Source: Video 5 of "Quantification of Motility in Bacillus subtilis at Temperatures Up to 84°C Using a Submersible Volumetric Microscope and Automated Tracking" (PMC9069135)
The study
The authors submerge a digital holographic microscope in a heated water bath to record Bacillus subtilis at a range of temperatures, and use tracking software to ask how bacterial motion depends on temperature and to separate active swimming from Brownian motion and thermal drift.

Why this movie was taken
It is one of a series at different temperatures. Live, unlabelled B. subtilis (type strain ATCC 6051) in motility medium, in a chamber 1 mm deep, were heated gradually; this recording is at 61 °C. The single grey panel is part of an amplitude reconstruction computed from holograms (520 nm laser), at one focal plane 180 µm above the slide. There is no fluorescence; grey level is reconstructed amplitude. For recordings above 50 °C the authors used frame-to-frame subtraction before reconstruction, to suppress noise from cells on the chamber surface. Objects above or below the plane are out of focus. 250 frames at 15 frames/s, about 17 s. Scale bar 20 µm.

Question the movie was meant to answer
At 61 °C, well away from the slide, do any cells move, and if so does the motion look like swimming, Brownian motion or drift?

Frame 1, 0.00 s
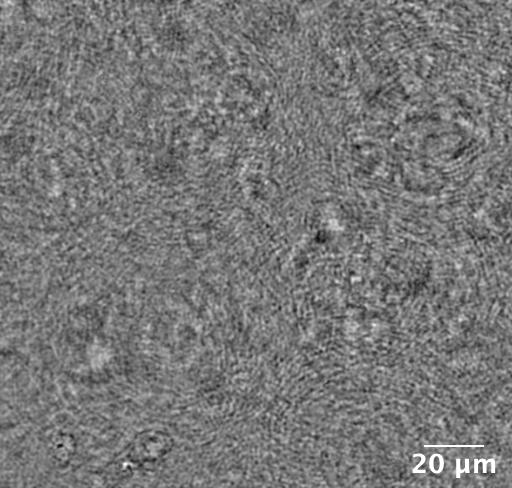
The system is a suspension of Bacillus subtilis, rods about 1 µm wide and a few µm long that swim with many flagella along the cell body. Ions flowing inward through membrane stators turn each flagellar motor. When the filaments bundle, the cell runs forward, and when the bundle loosens, it tumbles and reorients. Heat first speeds this machinery and thins the water. At 61 °C, above the usual growth limit of this species (roughly 50–55 °C), membranes probably leak ions and proteins begin to unfold, so the motors could lose power. A dead rod would still jiggle, more strongly in hot water, and convection could carry it along with its neighbours. The test is whether any cell keeps its own directed path 180 µm above the slide.

At this moment few cells can be identified. Small, high-contrast spots at the lower left are candidates near the focal plane, while broad ring patterns probably come from cells at other depths. Frame subtraction removes anything stationary, so a paired dark and bright patch right of centre may mark a cell that shifted between frames, and non-moving cells could be present unseen. One frame cannot separate swimming from Brownian motion or drift, or show which cells are alive.

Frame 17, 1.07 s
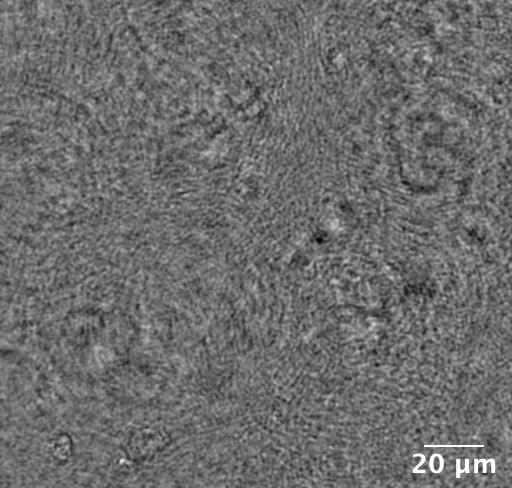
Some cells are already propelling themselves at 61 °C, so the flagellar motors of at least part of this population still have ion drive. A dark-cored body right of centre advances about 14 µm between 0.3 and 1.07 s, roughly 14 µm/s. From about 0.7 s a fainter, faster one comes in from the top edge and covers nearly 30 µm at about 53 µm/s. Thermal collisions should shift a rod only 1–2 µm in a second in water this hot, and the two paths differ in heading and speed, so jiggling or one shared flow cannot explain them. In other work *B. subtilis* runs at about 19 µm/s in liquid (PMC7298715), so the faster cell exceeds an ordinary run.

Other bodies do not swim. The bright candidate at the lower left moves only about 2 µm and its ringed neighbour less than 1 µm, as powerless rods would. A small ringed body near the top becomes clear by 0.5 s and hardly moves. The paired patch stays fixed, so it is more likely a subtraction residue or a fixed object.

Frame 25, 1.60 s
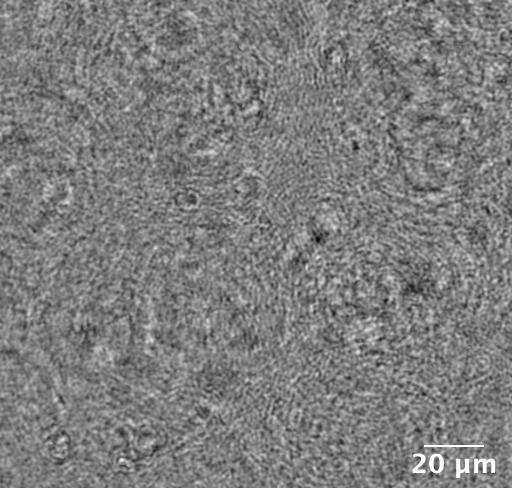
Several cells swim at once here, each on its own course. The fast cell coming down the right half covers nearly 30 µm in this half second, about 53 µm/s. The slower dark-cored body keeps its line for another 8 µm. A third body, faint and probably a little out of focus, moves away from the ringed pair at the lower left along the bottom of the field, covering about 15 µm. A fourth comes in from the lower right edge at about 13 µm/s. Headings that differ this much rule out one shared flow, and thermal jiggling would give only about 1 µm. Working flagella are the simplest explanation.

The ringed pair at the lower left shifts only about 1 µm, so passive and swimming bodies share the same water. Heat has therefore not stopped every cell, though the movie cannot show whether the passive ones are dead or merely stopped. A small ring left of centre sharpens from about 1.4 s without travelling, perhaps a rod changing depth, although the grain of the background also changes.

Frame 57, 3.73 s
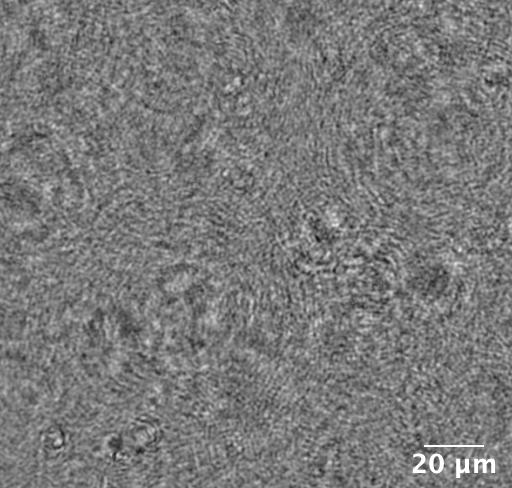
Swimming cells now cross the plane in several directions within the same two seconds. One runs along the bottom of the field for about 75 µm at roughly 35 µm/s, seen between 3.0 and 3.4 s as a rod with its long axis along its path. From about 2.5 s another runs leftward above centre for some 50 µm at 38 µm/s, and a third heads down and left at about 48 µm/s. From about 3.1 s a fourth heads up and right at about 37 µm/s. Diverging paths at the same moment cannot be convection, and each is many times the 2–3 µm expected from Brownian motion. The flagellar bundles of these cells must still be turning fast, helped by the thinner hot water.

The bodies at the lower left behave differently. The ringed body and its neighbour both creep about 2–2.5 µm up and to the left, which hints at slow convection under the jiggling. The small ring left of centre has almost vanished by 1.93 s, so my idea of a cell coming into focus is not supported.

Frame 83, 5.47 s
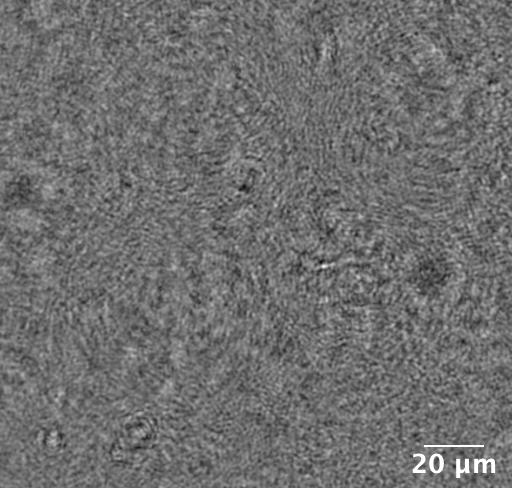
A swimming cell changes course in this interval, as a run-and-tumble swimmer would. The cell running leftward above centre slows at about 4.1 s, swings through roughly a right angle, and heads up the field at about 20 µm/s. By about 4.7 s it turns again and moves off to the right before blurring out. In *B. subtilis* such a turn can follow from a loosened flagellar bundle that re-forms, so switching as well as thrust probably survives at 61 °C; the bundle itself cannot be seen. A second cell keeps heading up and right for about 50 µm and leaves near the top at about 5 s, while the one heading down and left goes out past the bottom edge.

The lower-left bodies shift only about 1–2 µm, up and to the left again, consistent with slow drift plus jiggling. A short bright streak right of centre sharpens from about 4.7 s but stays put among parallel lines. It may be a rod seen side-on or a fringe, and it does not swim. The patch nearest centre fades by 5.5 s, so it may be an out-of-focus cell.

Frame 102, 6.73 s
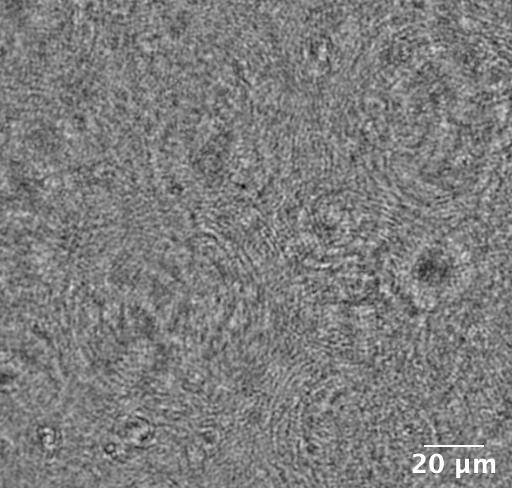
Fewer cells are swimming near the plane now, but one slow swimmer enters from the right edge at about 5.6 s. It moves about 14 µm up and to the left by 6.73 s, near 13 µm/s, as a small bright body. That is slower than the earlier runs but several times what thermal jiggling would give, and about ten times the creep of the bodies at the lower left. Partial loss of motor power is one possible reason, and a course tilted along the depth axis, which would shorten its path in this plane, is another.

At the lower left, the bright spot moves about 2 µm up and left while tightening into a small crisp ring, and the separate ringed body shifts nearly as far the same way. Their common direction now favours weak convection over jiggling alone.

The streak right of centre fades between about 5.9 and 6.1 s without travelling, while parallel lines persist there, so it may have been an interference fringe. Broad rings strengthen at the upper right and lower centre, probably from cells at other depths.

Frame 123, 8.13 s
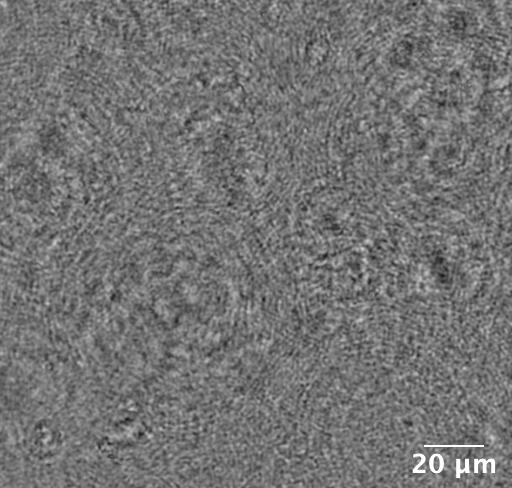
The slow swimmer keeps going on nearly the same line, covering about 19 µm in these 1.4 s, again near 13 µm/s. Steps that keep adding in one direction at a constant rate mark propulsion, since Brownian steps would have left it within about 2 µm. Its motors have therefore kept turning for more than two seconds at 61 °C. No faster runner stands out near the plane in this interval.

The bodies at the lower left continue their slow drift. The small ring moves about 2.5 µm and the larger ringed body beside the edge about 1.3 µm, both up or left, so weak local convection explains them better than jiggling alone. The larger body's ring widens and the small ring blurs by 8.1 s, as they would if rods left focus or turned.

Right of centre, a broad dark patch narrows and moves 2–3 µm the opposite way after about 7.5 s. It is probably an out-of-focus cell, so the water at its depth or position may flow differently. Broad rings forming left of centre probably come from another cell at a different depth.

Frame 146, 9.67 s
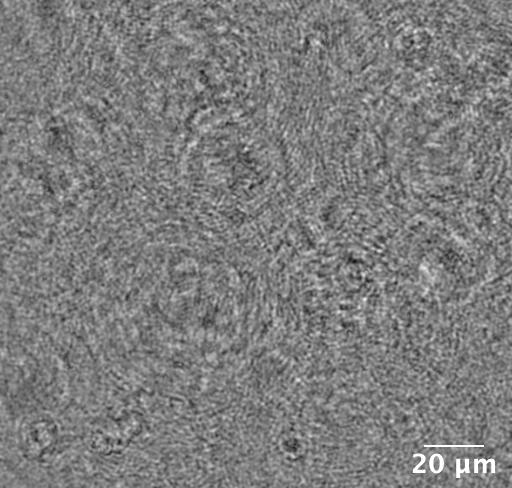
Swimming picks up again, with at least four cells on separate courses by the end. From about 8.3 s a dark-cored body right of centre runs leftward for about 40 µm at 27 µm/s. From about 9.2 s two more enter from the right and centre, both moving down and to the left at nearly 60 µm/s, each passing 20 µm by 9.67 s. The slow swimmer adds another 20 µm near 13 µm/s. Speeds ranging fourfold among neighbouring bodies mean each has its own drive. The fastest exceed the run speed of about 19 µm/s measured elsewhere in liquid (PMC7298715), as thinner water and faster motors could allow.

Other bodies stay passive. From about 9.1 s a faint mark at the lower centre contracts into a dark core with a ring and then stays within about 1 µm, probably a powerless rod brought into focus by jiggling or slow vertical flow. At the lower left, the small ring and its larger neighbour creep about 1–1.5 µm leftward, supporting weak drift. Right of centre, the dark patch again moves 2–3 µm the opposite way.

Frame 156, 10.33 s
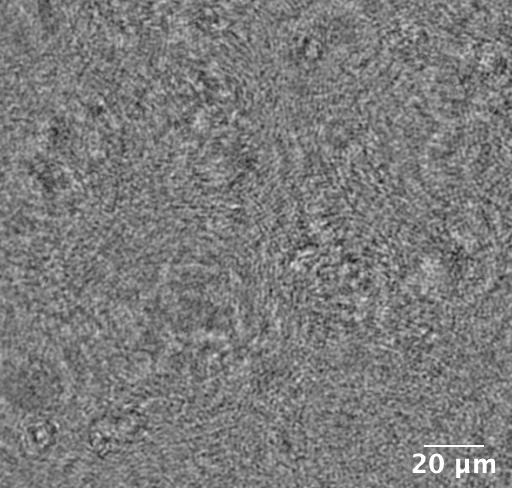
Two fast cells dominate this interval, each swimming nearly 40 µm in 0.67 s, close to 58 µm/s. Both cross from the right half toward the lower left on separate lines some 20 µm or more apart. One appears as a rod lying along its own direction of travel, as expected of a *B. subtilis* pushed by a flagellar bundle behind it. A third body left of the top body moves about 13 µm at roughly 20 µm/s, and the slow swimmer adds 9 µm. Proton flow and motor torque must therefore persist in these cells at 61 °C.

The probable cell at the lower centre slips out of focus without travelling. Its core and ring weaken by about 9.9 s and are almost gone at 10.33 s, as a powerless rod jiggling in depth or turning would do. The ringed bodies at the lower left move only about 1 µm, and the irregular one opens into a looser outline some 15 µm across, perhaps a chain, a clump or overlapping diffraction rings. The top body also keeps close to its place.

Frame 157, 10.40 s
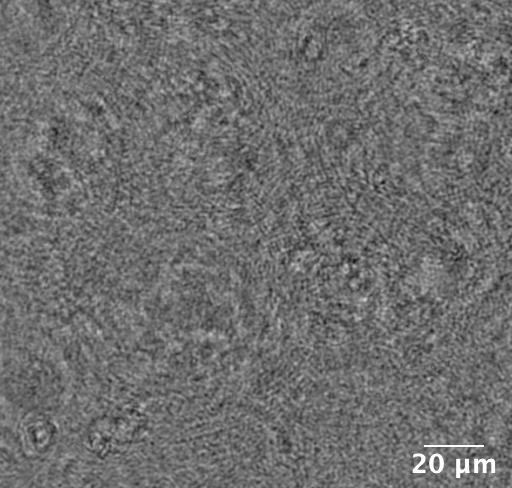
Both fast cells take another step of about 4 µm in this single frame, 0.07 s, in line with their preceding paths. Thermal collisions would shift a rod only about 0.4 µm in that time, so continued propulsion near 58 µm/s explains it best, although each is faint in any one frame. The slow swimmer advances about 1 µm, too little to judge by itself.

The ringed body at the lower left, its irregular neighbour and the top body all stay within about half a micrometre, as passive rods would. The contrast with the runners is therefore between cells, since all share the same hot water.

Right of centre, the fine texture rearranges and small ring-like marks appear, but the grain changes across the field in the same step, so I would not count those as cells coming into focus.

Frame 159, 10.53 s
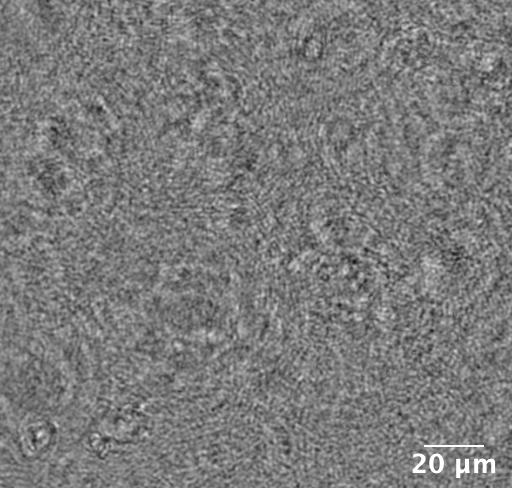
The two fast swimmers each cover a further 7–8 µm in these 0.13 s, holding speed and heading, so neither has tumbled. Straight, steady travel like this needs a bundle that stays together and motors that keep their torque. Jiggling would have produced about 0.6 µm in random directions.

The non-swimming bodies again stay within about half a micrometre: the ringed body at the lower left, its irregular neighbour and the top body. Heat could have disabled their motors, or they could be dead cells or clumps, and nothing here separates these.

The ringed body's outer ring becomes less complete, probably flicker. In its neighbour, a compact ring at one end stands out from a looser loop, which hints at two or more adjacent cells, though overlapping diffraction could do this. The shifting texture right of centre still looks like noise.

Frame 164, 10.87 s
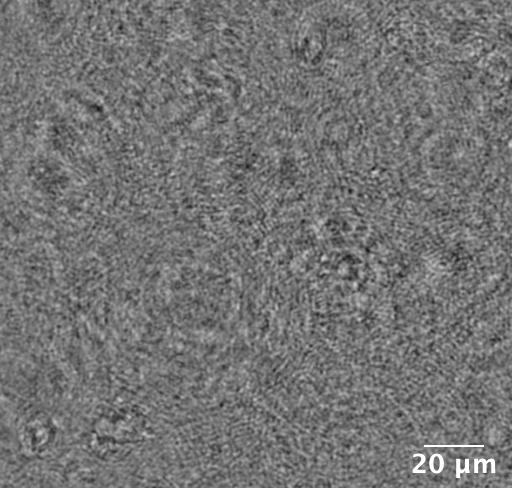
Both fast cells keep swimming, each adding about 20 µm in this third of a second, and one is now clear in single frames as a short bright rod pointing along its path. A rod aligned with its motion is what flagellar thrust produces; a tumbling, powerless rod would turn at random. The slow swimmer near the top adds 5 µm, still near 13–15 µm/s. Thermal jiggling would give about 1 µm.

The ringed body at the lower left and the top body stay within about 1 µm, as passive rods would. The irregular neighbour changes shape without travelling: the compact ring at one end loosens and a dark line forms along its lower edge from about 10.73 s. A chain or clump tilting thermally could do this, as could shifting diffraction rings.

Right of centre, scattered dark marks gather into a rough ring that persists from 10.73 s, so an out-of-focus cell may contribute to what I called noise. A small body above it jiggles within a few micrometres, with no directed path.

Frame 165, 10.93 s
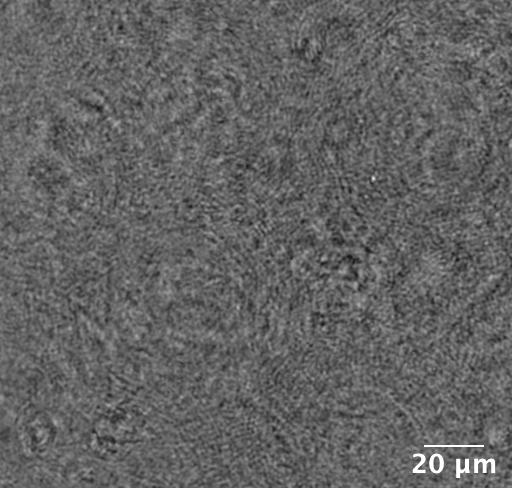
The two fast swimmers continue, each stepping a little over 3 µm in this single frame, and the one seen as a bright rod still points along its path. That is about eight times the 0.4 µm expected from thermal jiggling.

A second, eye-catching step is different. Right of centre, a faint mark gives way to a compact bright spot about 1.5 µm across and 2–2.5 µm farther down. A small body has been at this place since about 9.3 s, and it has wandered within roughly 4 µm without getting anywhere. The jump is therefore better read as a small body jiggling and coming into focus, with part of the shift due to its changing outline. A spore, a cell fragment or a rod seen end-on could look like this.

The ringed body and its neighbour at the lower left stay in place. The rough ring right of centre loses contrast, but the whole field dims too, so this says little about a cell.

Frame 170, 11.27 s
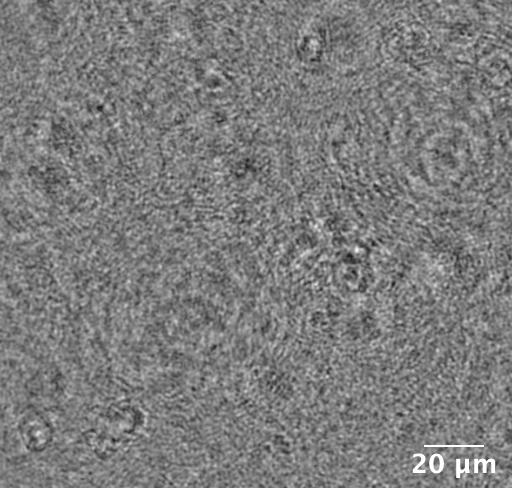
One fast swimmer travels on while the other fades. The first covers about 20 µm in this third of a second, nearing the left edge above the ringed bodies, still close to 58 µm/s. The second adds some 16 µm and becomes too faint to follow by about 11.2 s, probably because it swims obliquely out of focus. The slow swimmer near the top advances almost 5 µm and approaches the top body, which itself stays within about 1 µm. A moving and a still body side by side show that the difference lies in the cells and not in the flow.

The small bright body right of centre stays within about 2–3 µm of its place while its brightness comes and goes, as jiggling in depth would cause.

The ringed body at the lower left moves about 1 µm or less, and its irregular neighbour reopens into a loop without travelling, like a clump tilting. A broad ring on the right strengthens around a fixed centre, probably from a cell shifting slightly in depth.

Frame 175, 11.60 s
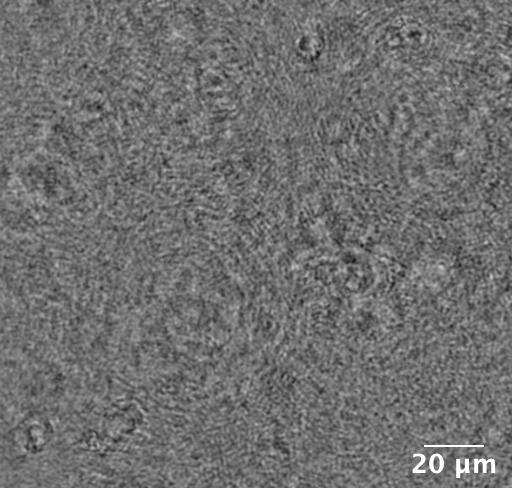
Swimmers keep passing through the plane. The fast cell runs its last 18 µm and leaves at the left edge by about 11.5 s, having held its course for about two seconds. A dark-cored body enters from the same edge and heads the other way at about 40 µm/s, covering some 14 µm. Opposite headings in one place at one time cannot come from a current. The slow swimmer passes close beside the top body, advancing 4–5 µm as a small bright rod while the top body shifts less than 1 µm.

The small body right of centre brightens again at 11.33 s within a few micrometres of where it was, so it is still jiggling.

Near the upper right, a diffuse ring tightens from about 11.47 s into two compact marks roughly 8 µm apart, perhaps two rods or the ends of a short chain drifting toward focus. The ringed body at the lower left shifts about 1 µm or less, and its irregular neighbour's loop flattens in place.

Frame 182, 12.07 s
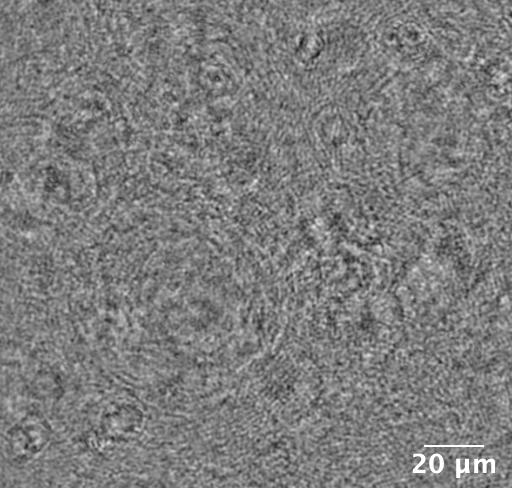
Several cells swim in different directions at once. The dark-cored body from the left edge continues rightward for another 17 µm at about 38 µm/s. A second moves down and to the left from the centre, covering 22 µm at about 45 µm/s. Others advance along the bottom edge at roughly 20 µm/s, and the slow swimmer adds 6–7 µm as it leaves the top body behind. Such a mixture of headings and speeds is the signature of independent flagellar drive, and jiggling alone would give about 1 µm.

The passive bodies persist among them. The top body and the paired marks at the upper right stay within about 1 µm. At the lower left, the ringed body creeps about 1 µm leftward, and its irregular neighbour reopens into a rounder loop about 12 µm across, like a clump turning or changing depth.

Left of the top body, broken fringes tighten into a small ring with a dark core that holds its place. The bright curved line below centre lies along a broad ring and is probably a diffraction fringe.

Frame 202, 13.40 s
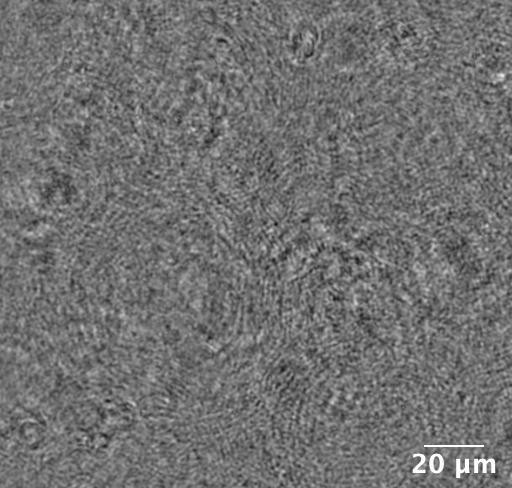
Swimming goes on while several passive bodies slip out of focus. A bright rod left of centre runs down and to the right for some 40 µm at about 45 µm/s and fades near 13.0 s, and the cell running the other way fades by about 12.5 s. The slow swimmer covers a further 20 µm before disappearing at about 13.4 s. It has then kept one general heading for nearly eight seconds, so its motors stay powered far longer than a brief burst. A dark-cored body at the lower centre moves about 16 µm at near 13 µm/s, a slow swimmer too or a body in a local current.

The paired marks at the upper right blur by about 12.9 s, and the small ring left of the top body is lost by 12.5 s, as powerless rods changing depth or tilt would do.

At the lower left, the ringed body and its neighbour each move 1.5–2 µm up or left, again slow drift plus jiggling. The top body stays within about 2 µm and shows a clearer oval outline. The curved line below centre vanishes, supporting a fringe.

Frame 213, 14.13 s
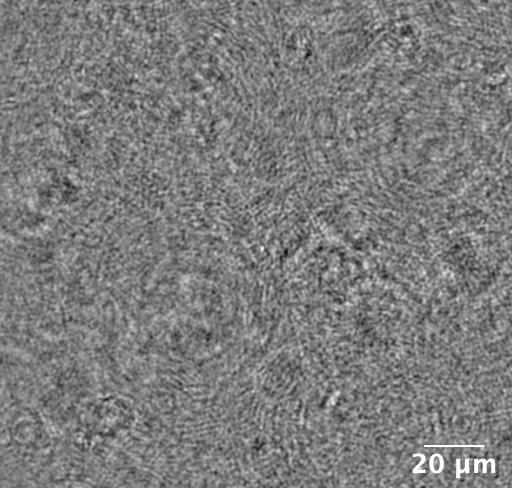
A fast cell swims in from the left edge at about 13.5 s and covers some 31 µm by 14.13 s, about 42 µm/s. It sharpens as it goes, and by 14.13 s it is a bright rod a few µm long lying exactly along its path. A *B. subtilis* driven by a flagellar bundle and swimming obliquely into the focal plane would look just like this. Brownian motion would give about 1.4 µm, and the drift of other bodies less than 2 µm. A dark-cored body at the lower right moves 8 µm at about 10 µm/s, which could be weak swimming or local flow.

In the lower centre, a faint mark present from about 13.9 s sharpens into a bright streak with a dark flank but stays within about 1 µm. It is probably a passive rod brought into focus, since a swimmer would have moved on. At the upper right, a dark core with a ring re-emerges where the paired marks had blurred, so that fading was reversible. The irregular neighbour at the lower left reopens into a loop in place.

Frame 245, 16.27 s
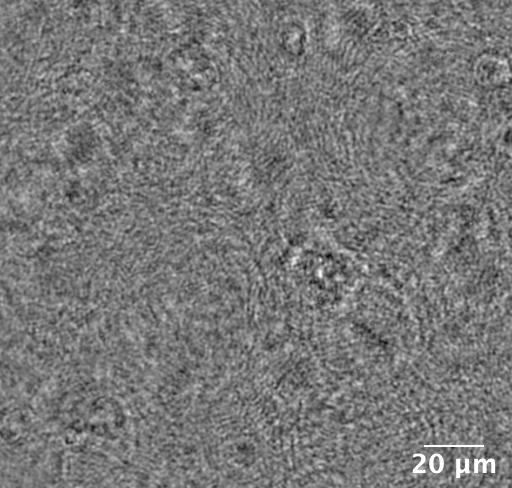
The fast cell swims on through the centre, covering nearly 90 µm in these 2.1 s at about 41 µm/s. Its bright rod blurs, is faint between about 14.3 and 15 s, and returns as a dark body on the same line. A cell passing obliquely through the focal plane would change contrast in this way, so this swimmer probably moves in depth as well as across the field. Its steady line and speed show propulsion that has lasted about 2.7 s. The dark-cored body at the lower right fades by about 14.6 s.

At the lower left, the ringed body and its irregular neighbour both shift about 5 µm leftward, beyond the roughly 2.5 µm expected from jiggling, and the top body moves a few micrometres the same way. Slow convection added to Brownian motion explains these. The neighbour's loop flattens by 15.2 s and reopens by 16.27 s, as a turning clump might.

Right of centre, the rough ring tightens from about 15.2 s and gains a bright core that holds its place. The lower-centre streak fades in place by 15.2 s, as a passive rod would.

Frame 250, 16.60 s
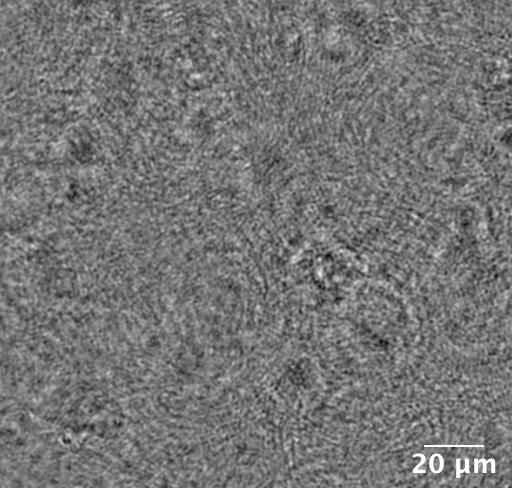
The fast swimmer is still moving as the recording ends. It covers about 15 µm in this third of a second, near 40 µm/s, as a dark spot that softens into a ring by the last frames, probably because the cell is leaving the focal plane. At least one cell is therefore under way at 61 °C from about 13.5 s to the end without a clear turn.

The ringed body at the lower left moves only about 1 µm, in the same direction as the weak drift, while its neighbour's loop breaks up again in place. The top body loses its oval outline from about 16.5 s without travelling, and the ring near the upper right edge also fades, as powerless rods tilting or jiggling in depth would do. Right of centre, the bright core dims while its surrounding marks stay put.

In the lower centre, a faint patch darkens from about 16.47 s and holds its position, probably an out-of-focus cell. Why some cells swim and others do not cannot be read from these frames.

